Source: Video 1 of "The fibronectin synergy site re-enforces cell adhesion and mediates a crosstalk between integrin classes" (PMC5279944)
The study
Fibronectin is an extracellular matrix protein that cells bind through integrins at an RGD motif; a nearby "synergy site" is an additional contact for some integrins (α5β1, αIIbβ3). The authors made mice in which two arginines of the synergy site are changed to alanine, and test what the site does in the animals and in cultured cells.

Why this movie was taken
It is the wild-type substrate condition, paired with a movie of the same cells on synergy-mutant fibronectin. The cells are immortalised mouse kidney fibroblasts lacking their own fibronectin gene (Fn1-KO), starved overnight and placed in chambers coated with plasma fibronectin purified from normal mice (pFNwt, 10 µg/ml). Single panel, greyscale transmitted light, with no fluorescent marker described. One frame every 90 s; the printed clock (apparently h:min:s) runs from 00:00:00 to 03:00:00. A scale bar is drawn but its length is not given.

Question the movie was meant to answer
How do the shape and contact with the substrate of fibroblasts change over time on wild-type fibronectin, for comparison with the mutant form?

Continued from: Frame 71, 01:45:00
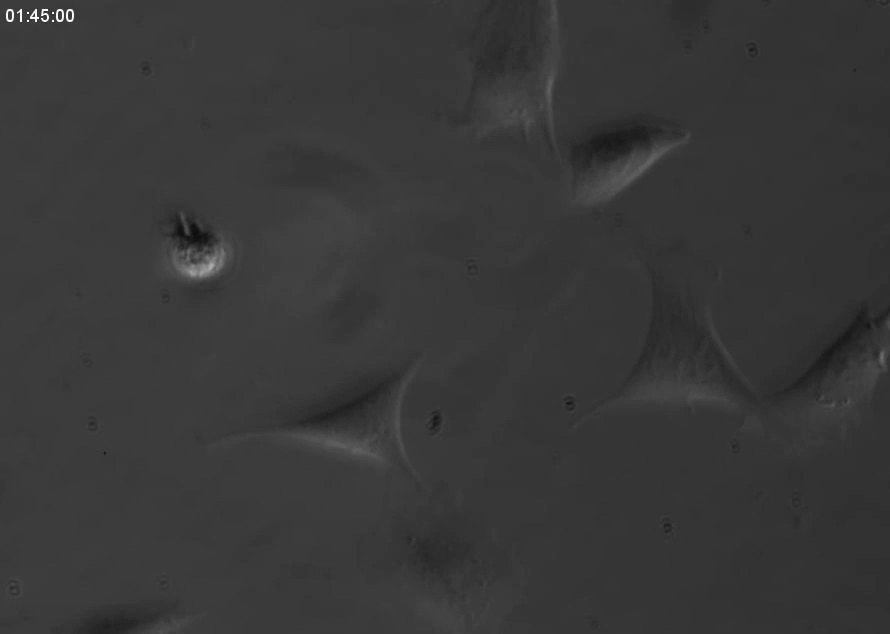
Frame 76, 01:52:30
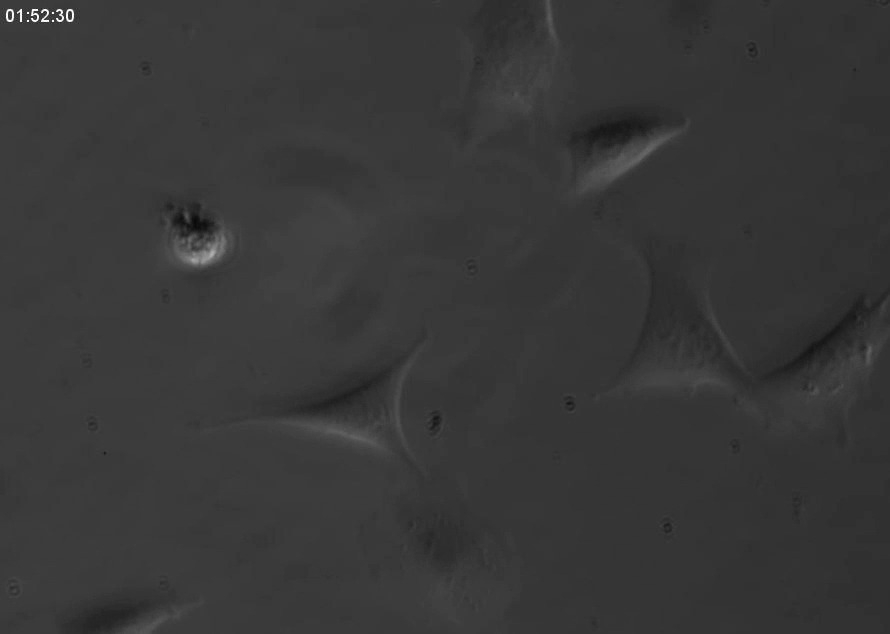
The leader is giving up one of its trial attachments. Its lower front projection withdraws steadily toward the body while the margin above it stays curved, so the lengthening seen earlier did not secure lasting adhesion; myosin II probably outpulled those integrin contacts. Its tail still meets the edge cell's tip. The central cell nearly keeps its shape, both corners only slightly sharper, suggesting stable adhesions balance contraction.

The uppermost cell thins and loses the taut margin to its neighbour, while a soft-edged bulge forms on that side. Local tension has probably relaxed as membrane protrudes, which weakens the case for a firm junction.

The late arrival's single spike shortens and gives way to several small knobs. Repeated blebbing under a contractile cortex now looks as likely as polarised actin protrusion, and still no skirt forms.

All cells shift together past specks that stay fixed in every frame and so lie on the optics. This is stage movement, which goes back and forth without building up, so only changes of one cell relative to another are read as biology here.

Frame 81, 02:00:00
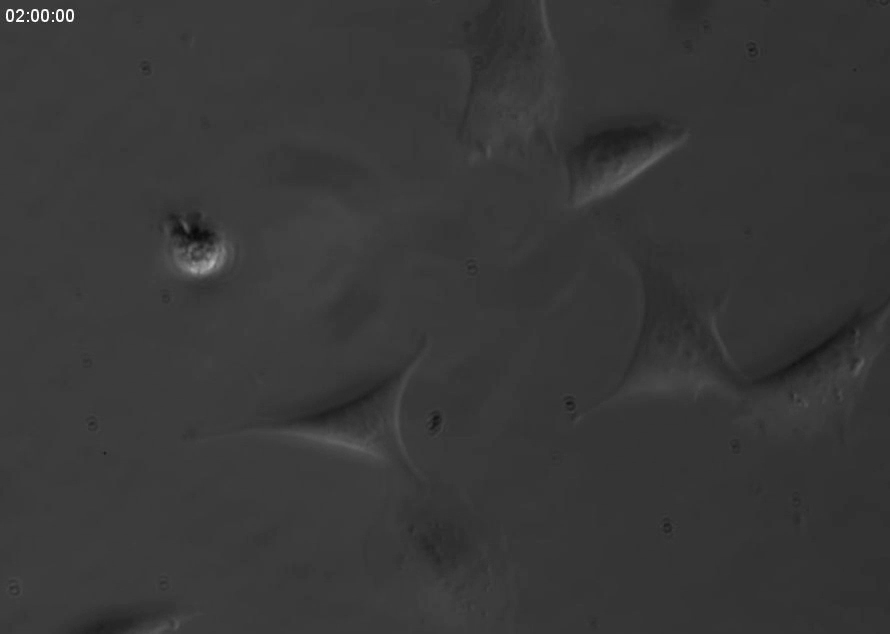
The leader has not abandoned its lower front: that projection reverses its withdrawal and lengthens again into a thin point, mostly between 01:54 and 01:58:30, then nearly holds. The earlier loss was therefore one phase of a protrusion–retraction cycle. New actin growth probably found fresh fibronectin for integrins to grip. A short spike also stands out on the leader's opposite margin, while its tail still meets the edge cell, which loses its small outer point.

The uppermost cell spreads again after thinning. From 01:55:30 it gains a side shoulder, then a concave edge, and its lower margin breaks into several small points. Separate new adhesions probably hold these points while myosin II draws in the membrane between them.

The central cell extends its long tip only slightly, so its adhesions still appear to balance contraction. The late arrival keeps knobs on a tall, round body without a skirt, so persistent blebbing remains plausible. The cells' shared shift past fixed specks again looks like drift rather than migration.

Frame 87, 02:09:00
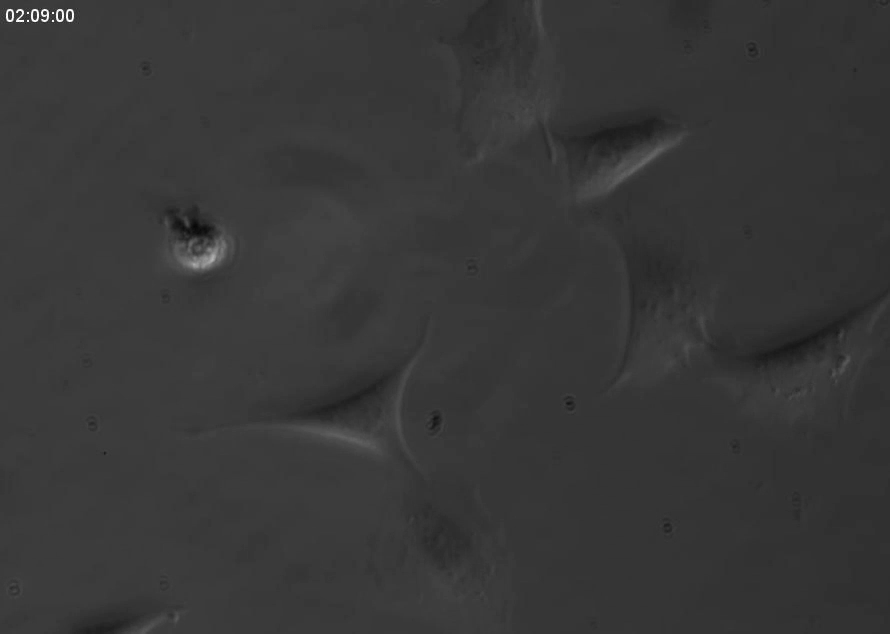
The leader is letting go of its lower front again: from about 02:04:30 the thin point withdraws toward the body. The curved margin above it creeps outward beyond the cells' small shared shift. The regained grip was therefore short-lived, and protrusion has probably moved to the flank as myosin II pulls in the weakly held tip. On the opposite side, the leader's short spike disappears and its tail shortens, while the edge cell's tip pushes closer to the leader's body. A small ruffle-like fold appears where they meet, and the gap between them becomes a rounded notch. The edge cell may be following the retreating tail, though overlap remains possible.

The uppermost cell replaces most of the small points along its lower margin with a smoother edge and extends its outer shoulder. A sharp line returns between it and its neighbour, consistent with renewed contact but not proof of a junction.

The central cell holds its shape. The late arrival keeps its knobs without a skirt, still dominated by cortical tension.

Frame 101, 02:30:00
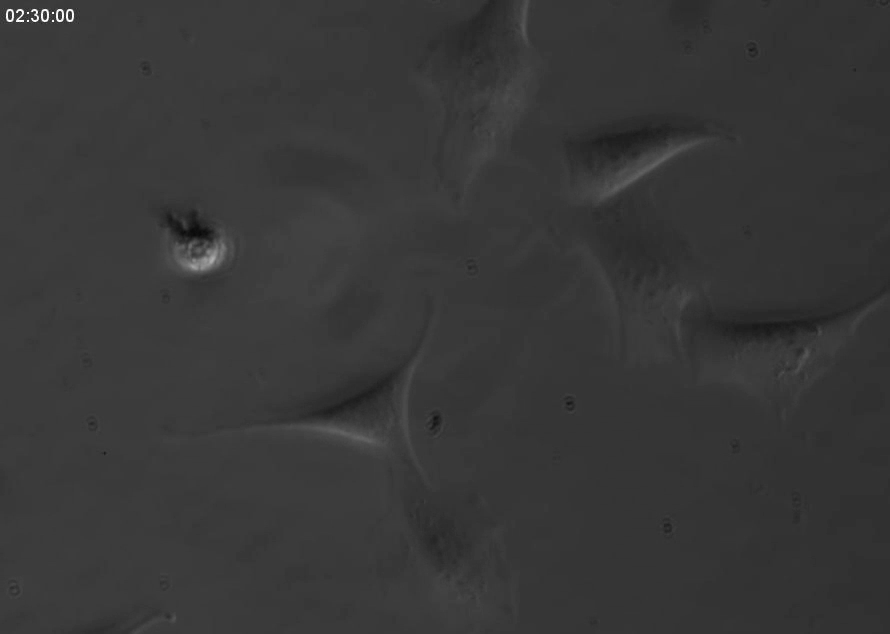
The leader is redirecting its migration. Its lower front point withdraws into a blunter end, while its granular body moves toward the spindle-shaped neighbour, probably as protrusion on that side gains adhesions and myosin II pulls the cell forward. The round late arrival stays nearly still, so drift alone cannot explain this. The edge cell advances behind the leader, its narrow tip becoming a broad front by 02:27, with a long sharp boundary between them. This strengthens the case for contact, though overlap remains possible. The edge cell also gains a lower point, probably a new adhesion.

The uppermost cell separates from its neighbour: the sharp line between them disappears by about 02:19:30, and its lower end tapers to a point as a gap opens. Any contact was therefore short-lived. The neighbour draws out a thin outer process, and the central cell slightly lengthens its tip and lower corner, so both remain strongly polarised. The late arrival still forms no skirt.

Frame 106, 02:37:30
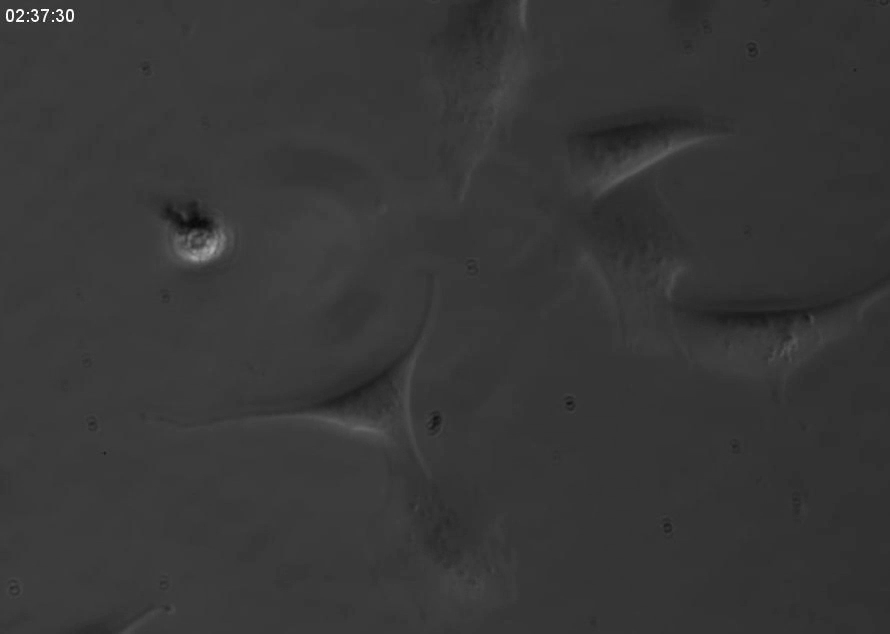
The edge cell continues to press forward behind the leader while partly drawing in its lower foothold. Its front creeps further into the leader's flank, and a bright fold persists where they meet. Its lower point shortens by more than the cells' shared shift but remains as a narrow spike. Some adhesion there therefore probably still holds while myosin II draws in the margin beside it. The leader's front now lies against the lower edge of the spindle-shaped neighbour, and by 02:34:30 a thin, taut margin runs from there down toward the edge cell. The leader's lower flank narrows between its curved edge and the edge cell. This fits rear withdrawal, though overlap with both cells hides part of its outline.

The central cell extends its long process a little further as a thin, slightly wavy line, and its two opposite corners hold with the taut edge between them. Stable adhesions there probably still balance contraction while slow actin growth feeds the tip. The uppermost cell narrows toward its lower point, consistent with continued contraction, and its former neighbour stays a spindle. The late arrival keeps its knobs on a tall, round body and forms no skirt, so its failure to spread still contrasts with the others on the same fibronectin.

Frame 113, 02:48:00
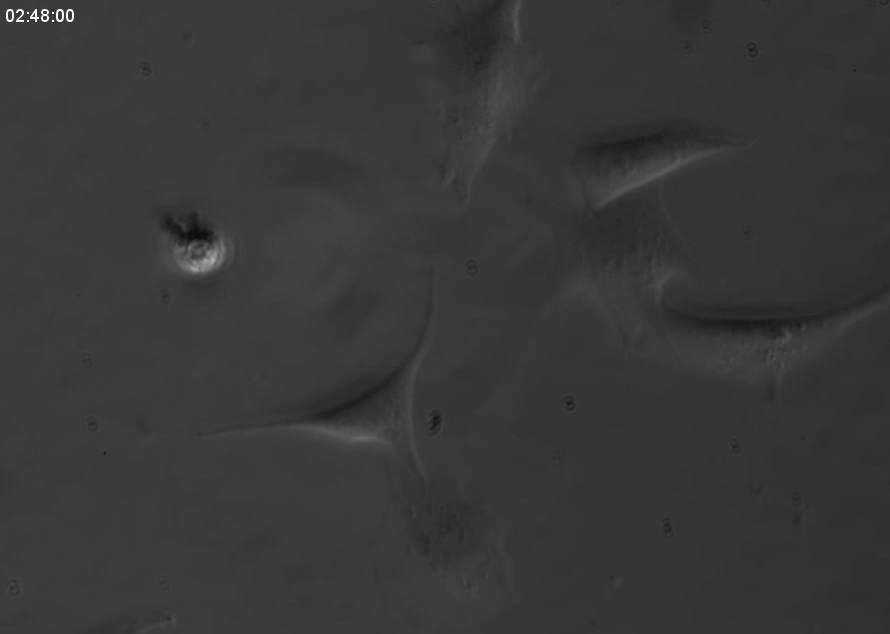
The central cell pulls its longest process taut while its far tip stays in place. From about 02:42 the slightly wavy outer stretch straightens and thins, and by 02:48 it can hardly be traced beyond a dense bead that has moved back toward the body. Yet a small dark patch at the old tip keeps its position and becomes more distinct. The tip's integrin contacts therefore probably hold while myosin II stretches the shaft between them, although a severed remnant left on the fibronectin could look similar. The opposite upper corner edges outward against the cells' shared drift, and the taut edge below it persists, so adhesions there also seem to hold.

The uppermost cell splits its single lower point into two, with a small notch between them, and a short point emerges on its upper flank. It is probably testing new adhesions after its earlier narrowing. The edge cell's front creeps slightly further into the leader's flank, while the leader's long curved margin draws up into a blunt corner and a faint sheet spreads on that side. The late arrival only shifts with the drift, still knobbed, tall and without a skirt.

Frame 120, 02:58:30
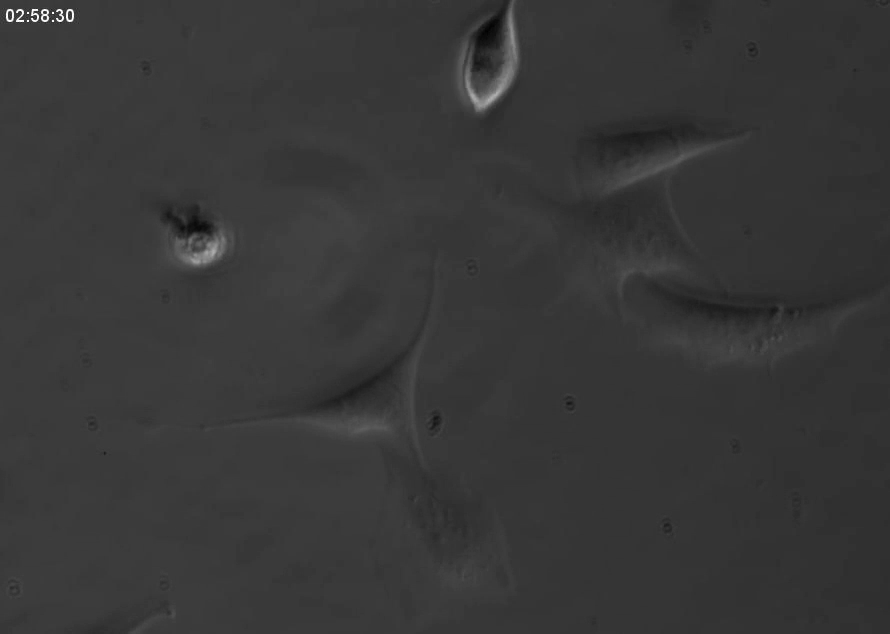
The uppermost cell abruptly gives up its spread state. Until 02:54 it is still flat, with small spikes along one flank. By 02:55:30 its flank is smooth and its margin brightens, then its lower tail pulls in, leaving a compact, strongly refractile spindle by 02:58:30. It has therefore become taller, and because its neighbours stay flat, a focus change cannot explain this. Myosin II contraction has probably outpulled or followed the loss of its integrin adhesions. Rounding for mitosis, when cells dismantle these adhesions (PMC9106588), or a contractile collapse are both possible, and the movie shows no chromosomes to decide between them.

The edge cell keeps pushing into the leader's flank, its front fold becoming a sharp hook as the leader's lower margin recedes, consistent with coupled advance and withdrawal. The leader meanwhile spreads away from it, extending a thin, faint tongue along the lower side of the spindle-shaped neighbour, so its protrusion has probably moved to the side facing free fibronectin. The central cell shows a faint, straight thread joining its process to the dark patch at its tip, which supports a held tip under tension. The late arrival stays tall and knobbed, without a skirt.

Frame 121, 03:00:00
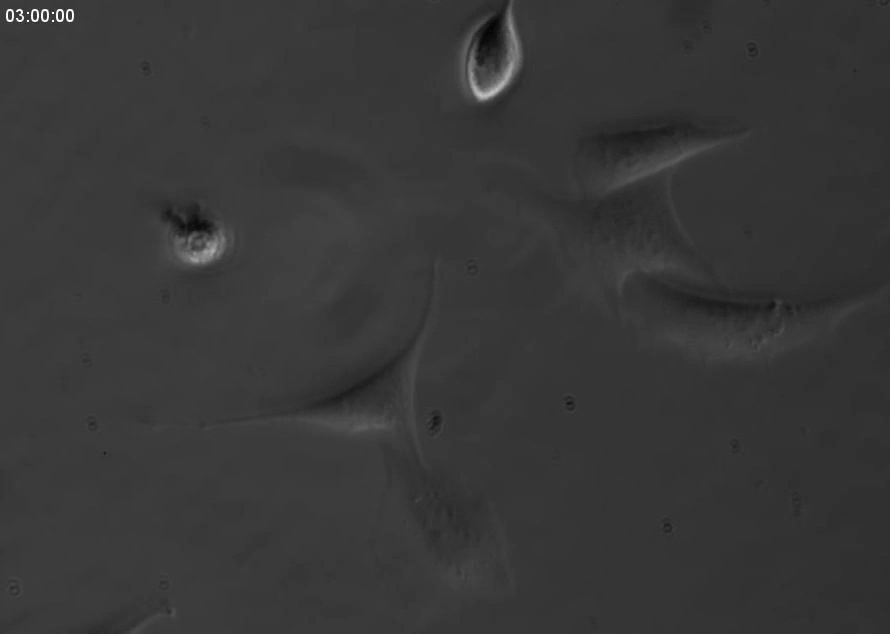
The uppermost cell keeps rounding. Its lower end draws up further and blunts, turning the spindle into a teardrop with a thick bright rim, while a narrow point still runs from its upper end to the field's edge. Myosin II is probably shortening the cell toward a remaining anchor there, after its lower integrin contacts let go. The retraction is slower than the initial collapse. Mitotic rounding remains possible, since dividing fibroblasts also stay tethered, and the movie ends before a division could be seen.

The other fibroblasts hardly change in these 90 s: the edge cell's hooked front stays against the leader's flank, the leader keeps its thin tongue beside the neighbour, and the central cell keeps its taut edge and the faint thread to its distal tip. The late arrival ends tall and knobbed. Over three hours, wild-type fibronectin thus supported spreading and polarisation in nearly all the cells, but neither uniformly nor irreversibly; any effect of the synergy site needs the mutant movie.

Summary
Fibroblasts spread when integrins grip adsorbed fibronectin and actin protrusion overcomes cortical tension; myosin II then pulls on the adhesions and shapes the cell. That is the known framework; no molecule is labelled here. At 00:00 five compact, refractile cells had barely begun. The leader flattened by 03:00 (min:s), and the lowest and uppermost cells by about 12–15 min. The central cell, which extended a process by 3 min, flattened only around 28–39 min, and the uppermost cell's neighbour later still. From about 25 min the leader polarised, followed by the others, with pointed corners joined by inward-curving edges, probably adhesions under contractile load; the lowest cell stayed broad. From about 1 h protrusions repeatedly advanced and withdrew. A cell entering from the field's edge reached the leader's tail by about 01:27 (h:min) and later pushed along its flank, while the leader spread up to and along the spindle-shaped neighbour. The uppermost cell rounded abruptly from 02:55:30. A late arrival never spread.

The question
On wild-type fibronectin, fibroblasts go from round to flat within minutes to tens of minutes, then become elongated or angular and keep remodelling; one later rounds up. The frames at 00:00:00, 00:15:00 and 01:18:00 show this sequence, 02:09:00 shows continued reshaping, and 03:00:00 shows both sustained spreading and reversal. The movie answers the shape question clearly for these few cells, but contact only partly: flattening and held corners imply adhesion without showing contact area, integrins or force. The scale bar has no stated length and cells landed at different times; the stage shifts back and forth but without net drift, so the leader's migration is real. In the companion movie on mutant fibronectin, most cells also lose their bright rims within about 15 min and several become elongated, while one granular cell stays compact. So few cells cannot show a difference in rate. In other work the synergy contact matters mainly at high force, and αv-class integrins compensate below that (PMC9265582), so spreading alone may be a weak test.

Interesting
1. The late arrival stays tall for nearly three hours and carries knobs from about 01:22:30. It could be damaged, dying, short of active integrins or over-contractile. I am sure it fails to spread, unsure why; a compact cell in the mutant movie shows that such failures are not special to this substrate. Viability and annexin V dyes, active-β1 staining and ROCK inhibition would separate these.

2. The uppermost cell rounds within minutes after hours of spreading. It could be entering mitosis or losing its adhesions to contraction; interphase cells that partly lose adhesion round in a similar way (PMC10165398). Rounding is clear, the cause open. A chromatin reporter with a paxillin or vinculin marker, filmed longer, would decide.

3. The edge cell's front advances along the leader as the leader's lower flank recedes. This could mean contact guidance, a pull between the cells or mere overlap. I am fairly sure of the coordinated change, unsure of coupling. Differently labelled membranes with N-cadherin imaging or depletion would test contact, and traction force microscopy would test pulling.

